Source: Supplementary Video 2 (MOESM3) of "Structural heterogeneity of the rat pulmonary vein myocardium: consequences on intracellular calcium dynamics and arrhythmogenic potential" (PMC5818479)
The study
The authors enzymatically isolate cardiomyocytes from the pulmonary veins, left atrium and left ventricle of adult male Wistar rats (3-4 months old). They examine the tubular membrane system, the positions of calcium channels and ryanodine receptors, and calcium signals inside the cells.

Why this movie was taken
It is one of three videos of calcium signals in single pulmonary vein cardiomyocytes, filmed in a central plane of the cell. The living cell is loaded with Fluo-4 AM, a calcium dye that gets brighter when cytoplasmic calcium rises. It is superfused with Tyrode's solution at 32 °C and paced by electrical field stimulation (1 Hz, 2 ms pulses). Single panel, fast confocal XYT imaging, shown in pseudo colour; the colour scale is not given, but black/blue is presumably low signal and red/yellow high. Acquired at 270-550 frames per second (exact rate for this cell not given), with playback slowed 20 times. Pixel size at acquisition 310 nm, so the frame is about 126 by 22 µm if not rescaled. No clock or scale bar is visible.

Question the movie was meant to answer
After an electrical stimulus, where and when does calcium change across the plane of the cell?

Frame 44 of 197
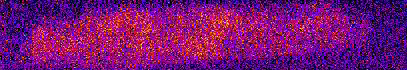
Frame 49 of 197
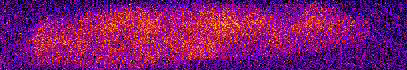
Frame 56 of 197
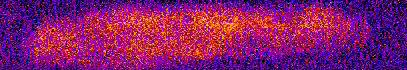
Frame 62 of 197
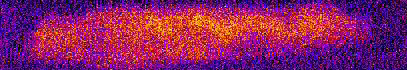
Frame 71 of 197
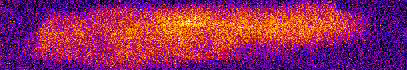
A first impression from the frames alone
One-sided transverse spread: one margin fires, the facing margin waits for calcium to cross the cell. Seen: in this half, calcium rises along one margin (half-rise near frame 47 in the notes), then in the core (near 57), and last at the facing margin (about 67-75). Established: cells without tubules usually fire at both edges, since both carry surface membrane. Inference: the silent edge may lack functional couplings of L-type channels and ryanodine receptors, or be a nucleus-filled or out-of-plane edge. Crossing roughly 10 µm in 20-28 frames would be very roughly 100-275 µm/s at the stated frame rates, in the range of regenerative calcium waves, so relayed release is plausible and simple buffered diffusion less so. A cell with one active and one inactive side would be an unusual polarity for a heart cell.

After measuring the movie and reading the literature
Late calcium patch on one cell edge
In one heart muscle cell from a rat lung vein, the main calcium rise reaches a short stretch of the edge about 30 frames late, seemingly spreading from nearby early sites, and the paper's own timing map already shows this late patch.

First, what could not be tested: the movie holds one beat, in one plane, of one cell, with no label for membrane, channels or nucleus. The cause of the late patch is therefore untested.

Heart muscle cells release calcium where surface channels sit against internal release channels. In cells with irregular tubules these couplings can be patchy. The first reader saw one half of a cell as active on one side and silent on the other.

The late margin is real in 1 of 1 beat. Right of the middle, calcium reaches half its rise at frame 46.5 in an upper interior zone and at 76.7 at the lower margin. Edge tracking, fixed boxes and four colour indices keep the order. The same measurement gives a uniform I-shaped movie and a late core in 9 of 12 segments of the U-shaped movie.

The one-sided reading fails. The early site is interior, and the upper rim is later. Only 3 of 12 segments show the strong pattern, in 2 patches; two others lean the opposite way. About 50 pixels left of the patch, the same margin is among the first places to fire, at frame 36. Calcium enters the patch obliquely, from above and along the margin. Nor is the patch fully silent: about 30% of its rise comes early, followed by a plateau and a steep late rise.

The U-shaped cell also has unequal edges in 4 of 12 segments, two of them rising in order from one edge to the other, at cell ends or frame borders. One-sided timing is thus not special to this cell.

Is the late rise relay or diffusion? A diffusion-only model with slow to moderate diffusion gives too small a peak. Fast diffusion fits roughly, but misses the early step, plateau and steepness. The model ignores other planes and pixel size is uncertain, so I favour recruited release without claiming it is shown. A nucleus or a focus shift is less likely, not excluded.

The source paper already shows the patch. Fig. 5B is the delay map of this cell, with the same late patch, early interior foci, early neighbour and second late patch. The text calls this W-shaped and says delay grows with distance from release sites. All seven main figures were viewed, as was Fig. S6. Wave-like recruitment and early interior sites are known in atrial cells, and late opening of orphaned receptors is modelled.

Left as new are a rough speed, the oblique approach, the early step and the diffusion test. I score it low.

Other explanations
1. Diffusion without local release (about 22%). For: lower amplitude in the patch (48 vs 79-88 index units); a fast-diffusion model roughly fits delay and peak. Against: needs high D, and misses the early step, plateau and steepness.

2. Nucleus at the late margin (about 7%). For: late, small rise and later fall (50% at frame 132 vs 114-116). Against: resting signal not raised (56 vs 55-63); fall to 25% only 12 frames later; delay graded, no border step. No nuclear stain: not excluded.

3. Thin or out-of-plane edge coming into focus (about 8%). For: at x=339 the lower edge moves from row 49 to 37; late rise coincides with contraction. Against: at x=225-255 the edge moves 1-5 px, and the lag survives edge tracking. Focus shift is untestable here.

4. Field polarity across the cell (under 3%). Against: lower margin earliest at x=198-216 and latest at x=240-267.

5. Noise or colour-scale artefact (under 2%). Against: narrow intervals, four colour indices agree, and the authors' map matches.

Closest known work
Nearest: PMC5818479 (source, opened): same cell, same patch in Fig. 5B, same general rule. Left as new: only a rough front speed, the oblique approach, the early step and the diffusion test.

PMC3630194 (opened, passages): 2-D fast confocal atrial imaging; asynchronous peripheral release spreading wave-like by fire-diffuse-fire; silent or missing units mentioned. Differs: spread is edge to centre.

PMC6107030 (opened, passages): models where axial tubule position shapes W-shaped transients. Simulated.

PMC6187065 (opened, passages): axial tubules give the earliest local calcium onset in mouse, rat and rabbit atrial cells. No late margin in passages read.

PMC7164608 (opened, passages): orphaned ryanodine receptors open late by propagated release. Simulated.

PMC9916916 (opened, passages): sheep pulmonary vein cells at 30 frames/s; no inward spread resolved.

PMC9855423 (abstract only): peripheral start with inward 'fire-diffuse-uptake-fire'.

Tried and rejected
Whole-half polarity: rejected, the lower margin holds an early site too. 'Margin fires first': rejected at x=240-267, the earliest site is interior. Fully silent patch: not supported, early step of about 14 index units. Contraction artefact: edge-tracked and fixed-box timings agree in the patch; the lower-right rim is motion-affected and was not interpreted. Colour-table dependence: order unchanged with four indices. Diffusion-only model: poor at D up to 2.3 px2/frame, rough fit at 5-8. Repeated frames: none found. Frame-rate calibration from Fig. 5B colours: not used, read by eye only. Controls: the measurement gives a uniform MOESM2 and a late core in MOESM4. Literature searches found no closer match. Correction to my first draft: core-late segments in MOESM4 are 9 of 12, not 8.

